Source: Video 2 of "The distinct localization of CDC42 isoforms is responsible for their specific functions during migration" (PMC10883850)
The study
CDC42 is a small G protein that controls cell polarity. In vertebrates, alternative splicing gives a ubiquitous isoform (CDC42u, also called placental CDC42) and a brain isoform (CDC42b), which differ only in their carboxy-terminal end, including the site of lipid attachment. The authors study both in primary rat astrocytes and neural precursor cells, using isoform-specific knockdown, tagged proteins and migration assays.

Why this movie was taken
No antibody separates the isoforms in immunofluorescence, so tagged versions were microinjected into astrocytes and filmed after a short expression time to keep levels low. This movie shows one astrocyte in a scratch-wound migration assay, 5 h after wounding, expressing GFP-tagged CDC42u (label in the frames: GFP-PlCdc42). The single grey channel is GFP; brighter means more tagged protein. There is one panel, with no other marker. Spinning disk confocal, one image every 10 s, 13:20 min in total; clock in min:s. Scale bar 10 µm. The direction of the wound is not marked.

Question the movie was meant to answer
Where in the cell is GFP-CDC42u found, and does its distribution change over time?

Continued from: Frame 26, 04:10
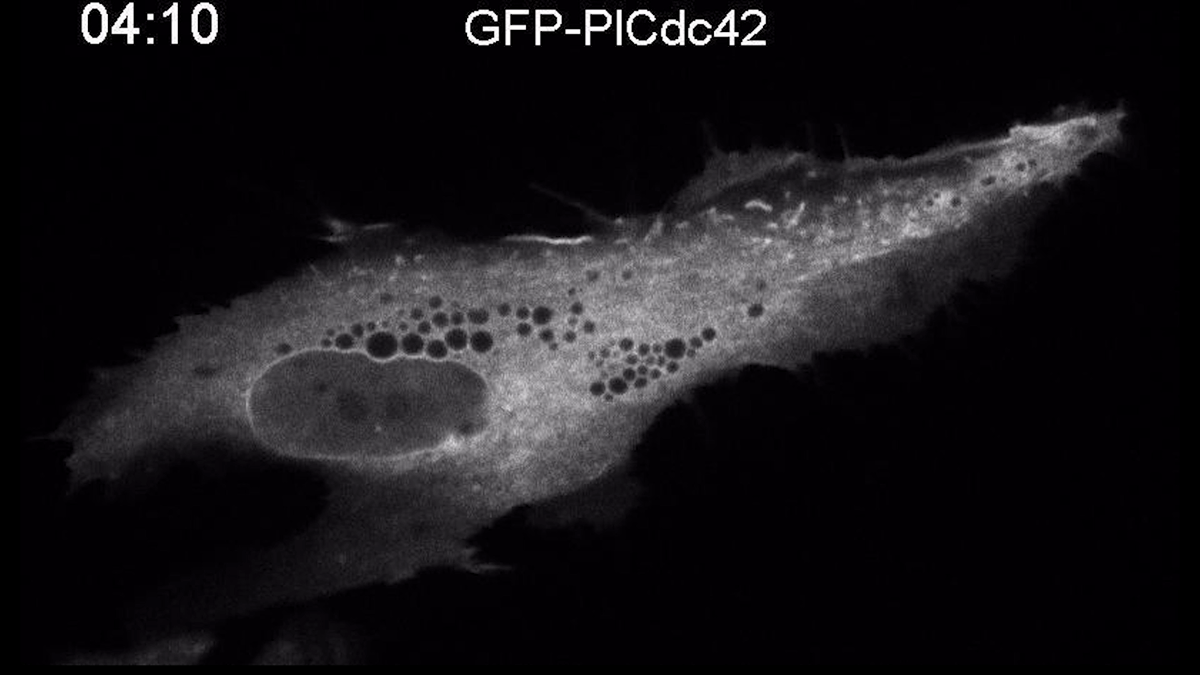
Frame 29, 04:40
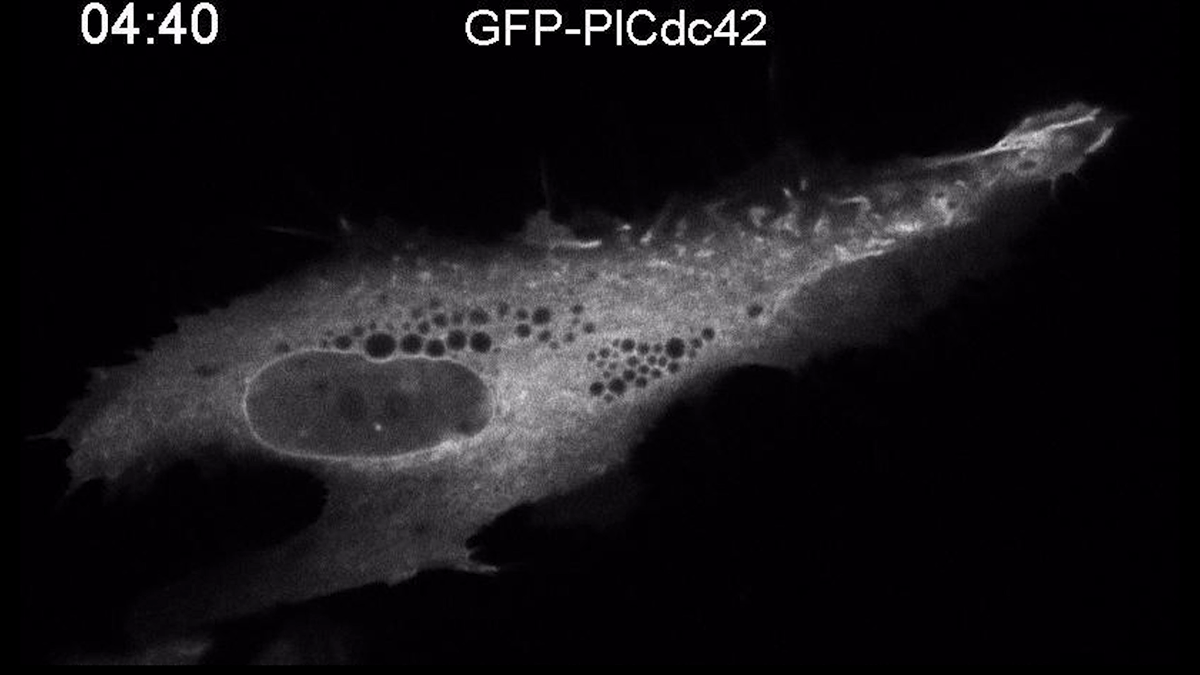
The astrocyte re-extends a small veil at its process end. By 04:20 a thin sheet emerges beyond the bright CDC42u line near the tip, and it persists through 04:40 as that line sharpens and the far end gains its own bright edge. Actin-driven protrusion together with dorsal folding would explain both, though the tip gains little ground.

A similar exchange occurs on the margin above the nuclear region: between 04:30 and 04:40 the marginal line shortens and a small spiked fan appears in its place. This again suggests that the line held folded membrane, now partly unfolded, rather than a stable recruitment site.

Along the process, CDC42u-lined fingers return and lengthen and the line beside the opposite lamella sharpens, while both lamellae dim. The plane has probably risen gradually, so these are not clearly new ruffles. A long filopodium appears on the respread flank by 04:20, then fades, perhaps by leaving focus. The nuclear rim and cytoplasmic pool stay similar.

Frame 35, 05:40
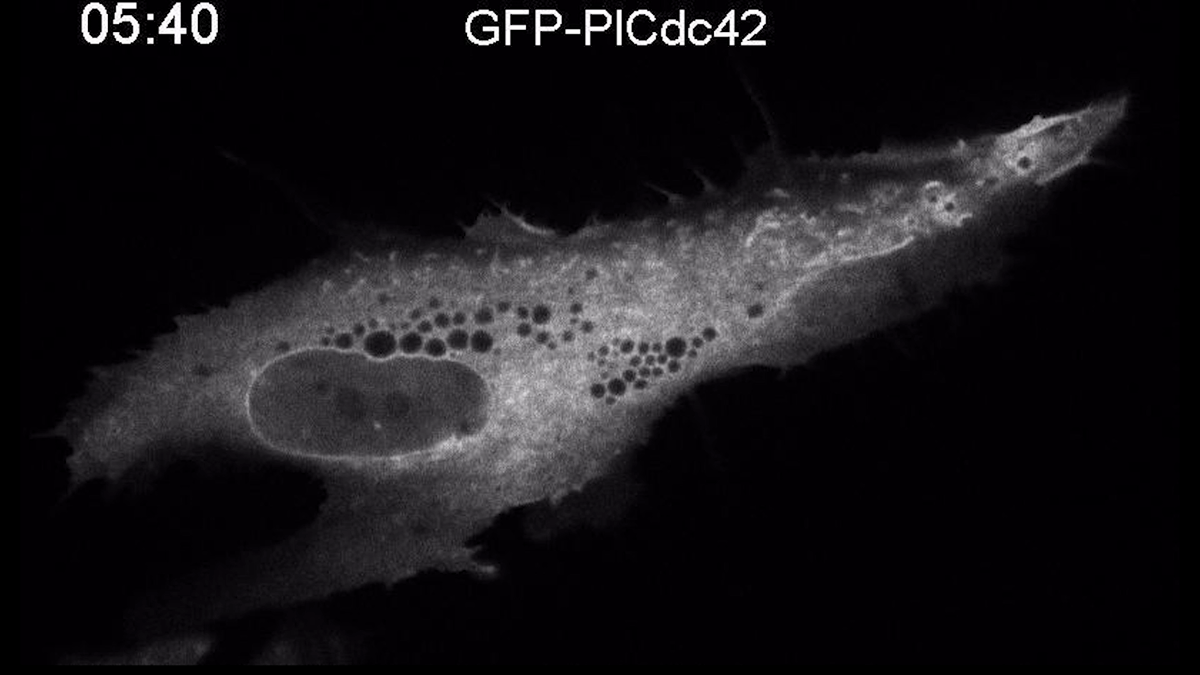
The astrocyte goes through another round of folding and respreading along its front-like process. The marginal CDC42u line near the tip shortens and is largely gone by 05:10, when a thin veil lies there and the tip is briefly hooked. The veil then lengthens along the flank, and by 05:40 the tip tapers to a point slightly farther out. Above the nuclear region, the marginal line lengthens until 05:00, arches, then gives way to a serrated veil and fan. Repeating this cycle at two sites strengthens the view that such lines are folded membrane.

The long filopodium on the respread flank is visible again and sweeps, so its earlier fading was probably loss of focus.

In the process, dark compartments persist beneath curved CDC42u-lined folds, but adjoining folds could mimic a vesicle coat, and no cup is seen sealing. Fingers and lamellae still vary partly with the plane. The cytoplasmic pool and nuclear rim stay steady, giving no sign of wider redistribution.

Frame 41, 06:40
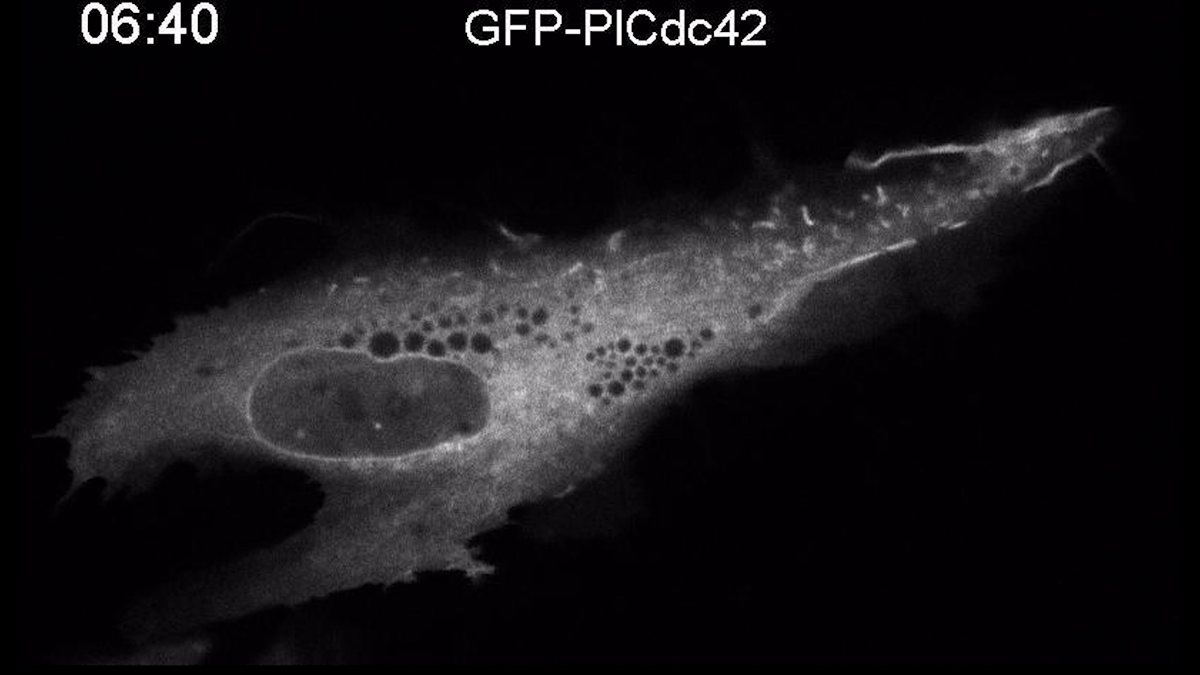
The astrocyte is probably lifting the lamella on its respread flank into an upright ruffle. The sheet keeps a broad face and a distinct end until about 06:20. A bright CDC42u line then forms along its outer margin, and by 06:40 it is a sharp, hooked edge separated from the process by a dark gap. The line forms where the edge already lay, so lifting in place fits better than the inward folding seen earlier. The sheet seen edge-on could supply the brightness without recruitment.

The optical plane rises in the last 10 s, since the opposite lamella dims, low compartments in the process fade and dorsal fingers separate into short, bright pieces. This exaggerates the gap, but the line and hook were already present at 06:30, before the rise.

Beside the tip, a spiky tuft appears by 06:00, branches by 06:30 and is gone at 06:40. Above the nuclear region, the fan folds up by 05:50, then extends a long filopodium that also disappears from view. Both are short-lived, and the tip draws back by roughly 1.5 µm. The nuclear rim and cytoplasmic pool stay similar, so CDC42u's visible changes still follow surface membrane.

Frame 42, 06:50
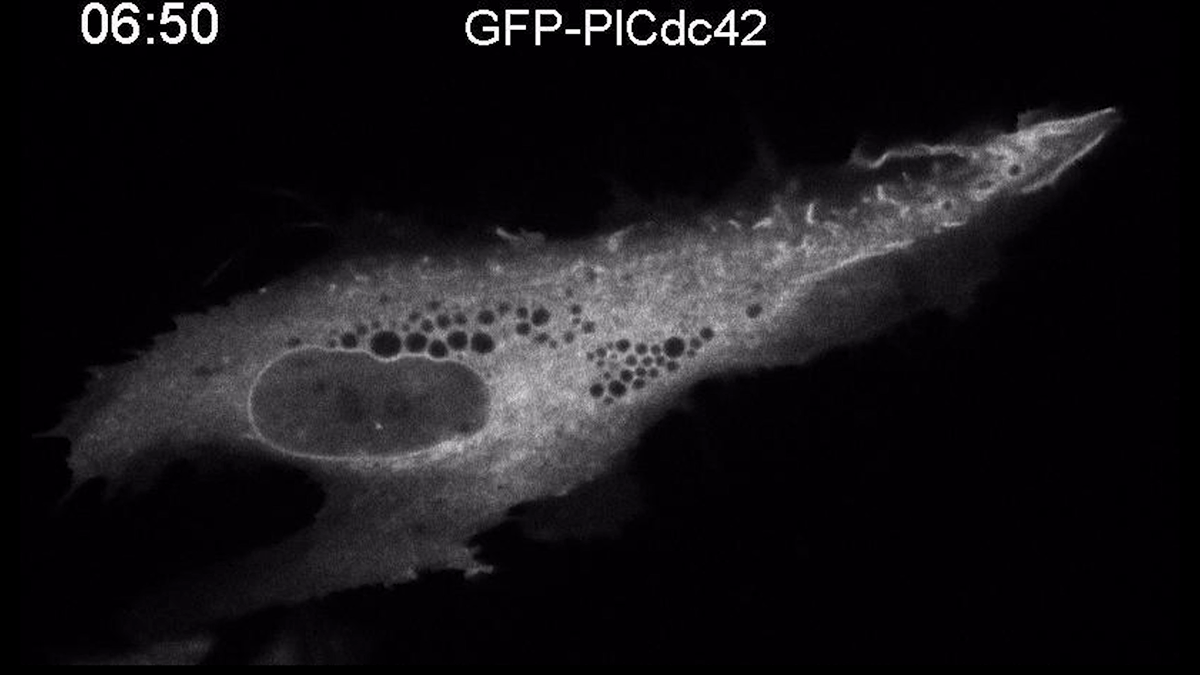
The astrocyte's upright ruffle on the respread flank is buckling: the smooth CDC42u line of 10 s ago is now wavy, dimmer and partly split in two toward the tip, while its hooked end carries a small veil. The ruffle is probably bending over, so the plane cuts it twice, and spreading the same membrane over a wider profile would dim it without CDC42u leaving.

The optical plane has probably dropped slightly, since the opposite lamella brightens and dark compartments reappear in the process. The ruffle and its dark gap remain, giving modest support to real lifting, and the dorsal fingers also persist, so the drop is small.

At the process end, CDC42u now outlines a nearly continuous fold along the opposite side up to the tip, the spike there is no longer visible, and a small veil emerges on the other side. Local folding and protrusion therefore continue without clear tip advance. The cytoplasmic pool and nuclear rim stay similar.

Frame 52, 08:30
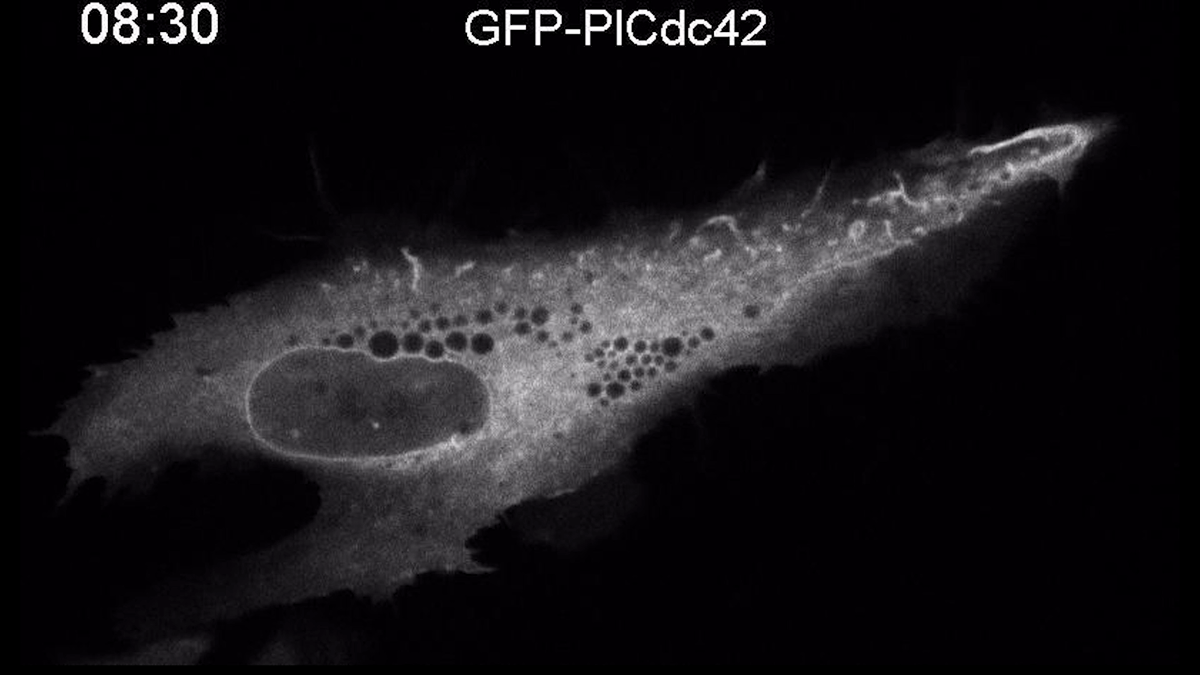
The astrocyte folds its process end into a longer-lasting CDC42u-lined hairpin. The buckled ruffle has mostly respread by 07:20, when a thin veil with spikes occupies its place and its bright line has shortened toward the tip. By 07:30 that line curves around the end, and through 08:30 it stays as a bright loop open toward the cell body. Beyond it lies only faint, pointed membrane: the thick cytoplasm has drawn back by about 2 µm while the thin fringe has lost less than 1 µm.

Lasting about a minute while neighbouring folds change shape, the loop is a better candidate for CDC42u enrichment than the brief lines seen before, but a steep or doubled membrane could still explain it without a membrane marker.

A spiky tuft beside the tip is gone by 08:00, while a spike on the opposite flank persists. Dorsal fingers lengthen, including one above the nucleus, and one in the process curls into a small ring by 08:30; sealing is not shown. The plane has probably risen a little late, dimming the opposite lamella. The nuclear rim and cytoplasmic pool remain similar.

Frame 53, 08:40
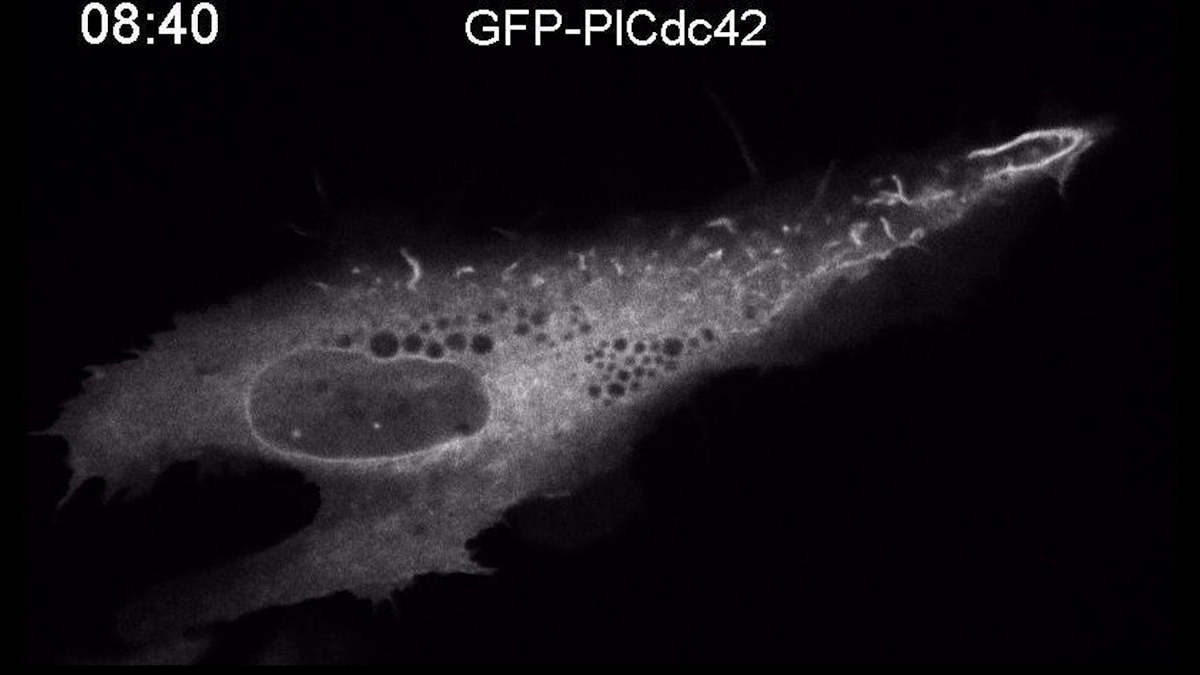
The astrocyte shows its higher surface structures more clearly, probably because the optical plane has continued to rise: the opposite lamella and low compartment in the process dim, while CDC42u sharpens along the line where process meets lamella. Over the same 10 s, the arched dorsal fold shrinks to a short piece and the small ring becomes an irregular, open shape. The ring was therefore probably a curled ruffle cut in cross-section, and macropinosome sealing remains unsupported.

The CDC42u-lined hairpin at the process end persists and stands out against a darker interior. Surviving this change of height suggests tall, steep membrane walls, which weakens the case for special enrichment there.

On the respread flank, a long, faint filopodium now extends where a short spike was. Such length may reflect rapid growth, but more likely the plane has met an upper part already projecting off the substrate. The nuclear rim changes little, giving no sign of CDC42u redistribution between compartments.

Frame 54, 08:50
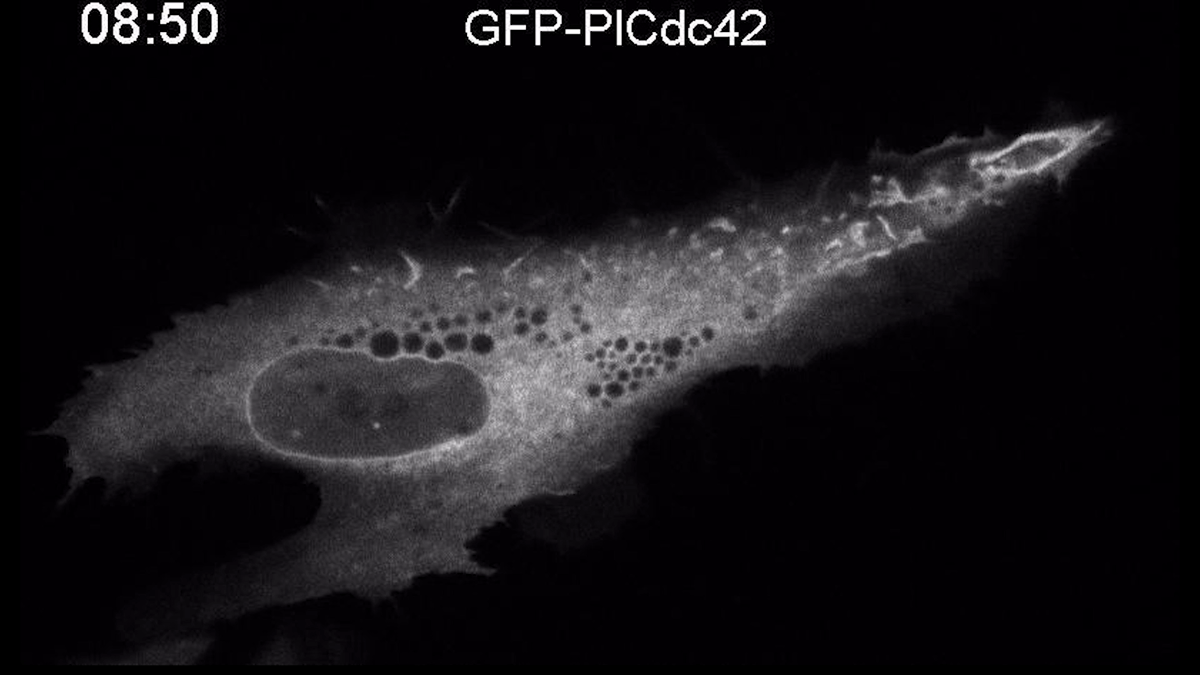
The astrocyte carries a thin, serrated veil along the respread flank near the process end, where almost no membrane was visible 10 s ago. The veil's edge lies up to about 2 µm beyond the faint margin of the previous image, which is fast for ordinary lamellipodial growth. At 08:30, with the plane about as low, a dim edge already lay along most of this line, so much of the veil was probably there and has re-entered focus as the optical plane dropped. Its brighter, sharper margin and the cellward end, which lies farther out than before, suggest some new spreading or lifting as well. The opposite lamella brightens, dark compartments reappear in the process and the line between process and lamella fades, all consistent with that drop.

The CDC42u-lined hairpin now looks like a nearly closed, narrower oval, with its open end merging into a meshwork around small dark compartments. It persists through this second height change, supporting steep membrane walls. One plane cannot show that it has sealed, and neighbouring cytoplasm could make the compartments appear rimmed.

Above the nucleus, thin filopodia come into view, while the long one farther forward fades, perhaps lying higher. The tip gains no clear ground, and the nuclear rim stays similar.

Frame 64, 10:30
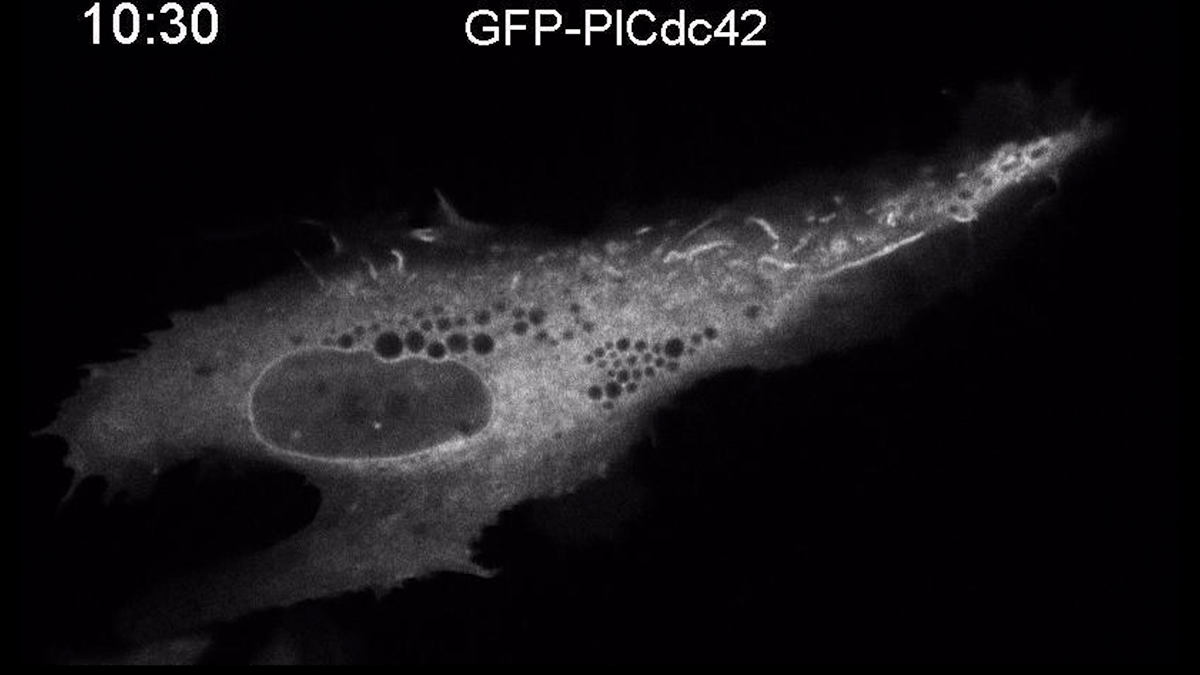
The astrocyte replaces the hairpin at its process end with a row of small round compartments. The CDC42u-lined oval narrows by 09:10 and breaks up, then at least four dark lumens with bright surrounds persist from 10:00 to 10:30. High features such as the dorsal fingers and the line beside the opposite lamella stay sharp meanwhile, so a focus drop alone does not explain them. This partly revives the case for CDC42u on macropinosomes or other vesicles, although no cup was seen sealing and cytoplasm squeezed between lumens could look like rims.

The respread flank folds into a bright line by 09:00, reopens as a broad veil at 09:40, then loses most of it while a fainter spiked veil spreads around the tip. Above the nucleus, a filopodium and a short line at 09:20 become a fan by 09:30, then a long marginal line that shortens to a spiked remnant by 10:30. CDC42u thus keeps following folding membrane, while the nuclear rim and cytoplasmic pool stay steady.

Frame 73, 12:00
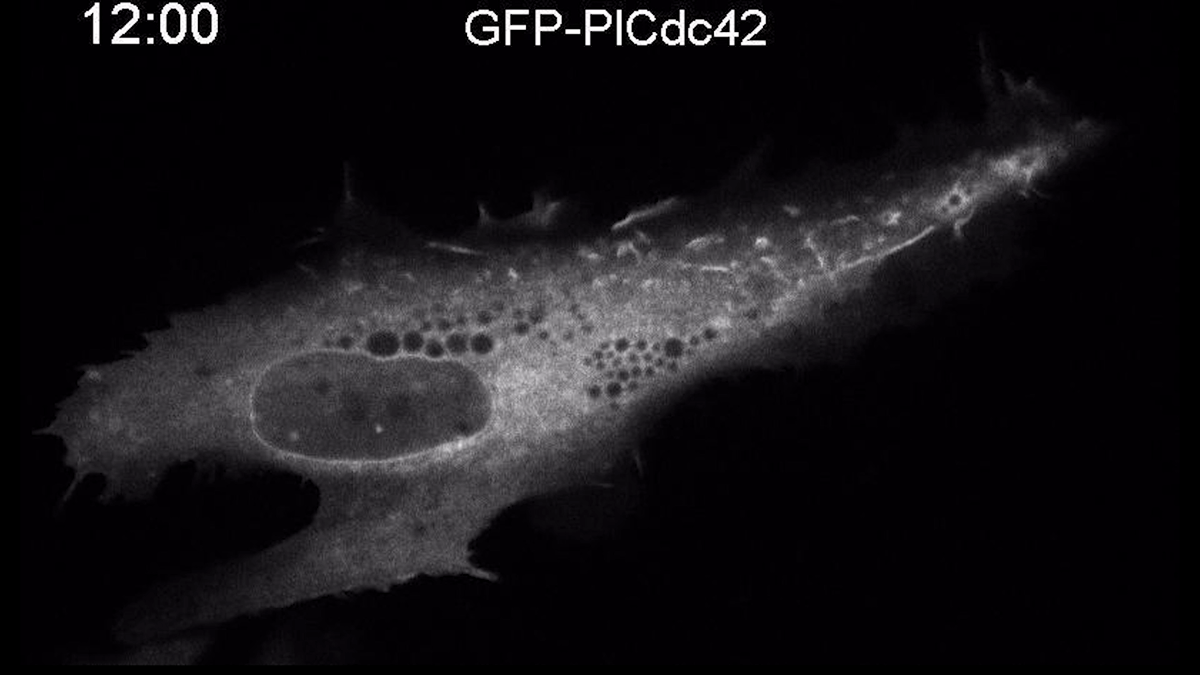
The astrocyte keeps one compartment in its process clearly visible while the rest of the row fades. The far lumens weaken after 11:10, and by 11:30 a single dark lumen with a bright CDC42u collar stands out, its collar about 1.5 µm across. It is the larger of a pair already there at 10:30 and moves only about 1 µm toward the cell body by 12:00, while nearby folds change. That persistence makes it the strongest candidate so far for CDC42u on a vesicle. Its smaller neighbour dims rather than visibly fusing with it, and the optical plane is high by now, so lost lumens may simply lie below it. Without a membrane marker, enrichment is unproven.

Dorsal ruffling continues: a CDC42u-lined fold lengthens, forks into a Y by 11:30 and breaks down by 12:00. The veil beside the tip becomes spiky and extends a filopodium, and the margin above the nucleus, nearly bare at 11:00, regrows spikes, fans and folds, yet the tip gains no ground.

By 12:00 the jagged margin on the nucleus's other side looks like a smoother arc with a thin fibre beyond it. The sheet below it keeps its extent, so the higher plane explains this better than retraction. The cytoplasmic pool stays steady, and the nuclear rim changes little.

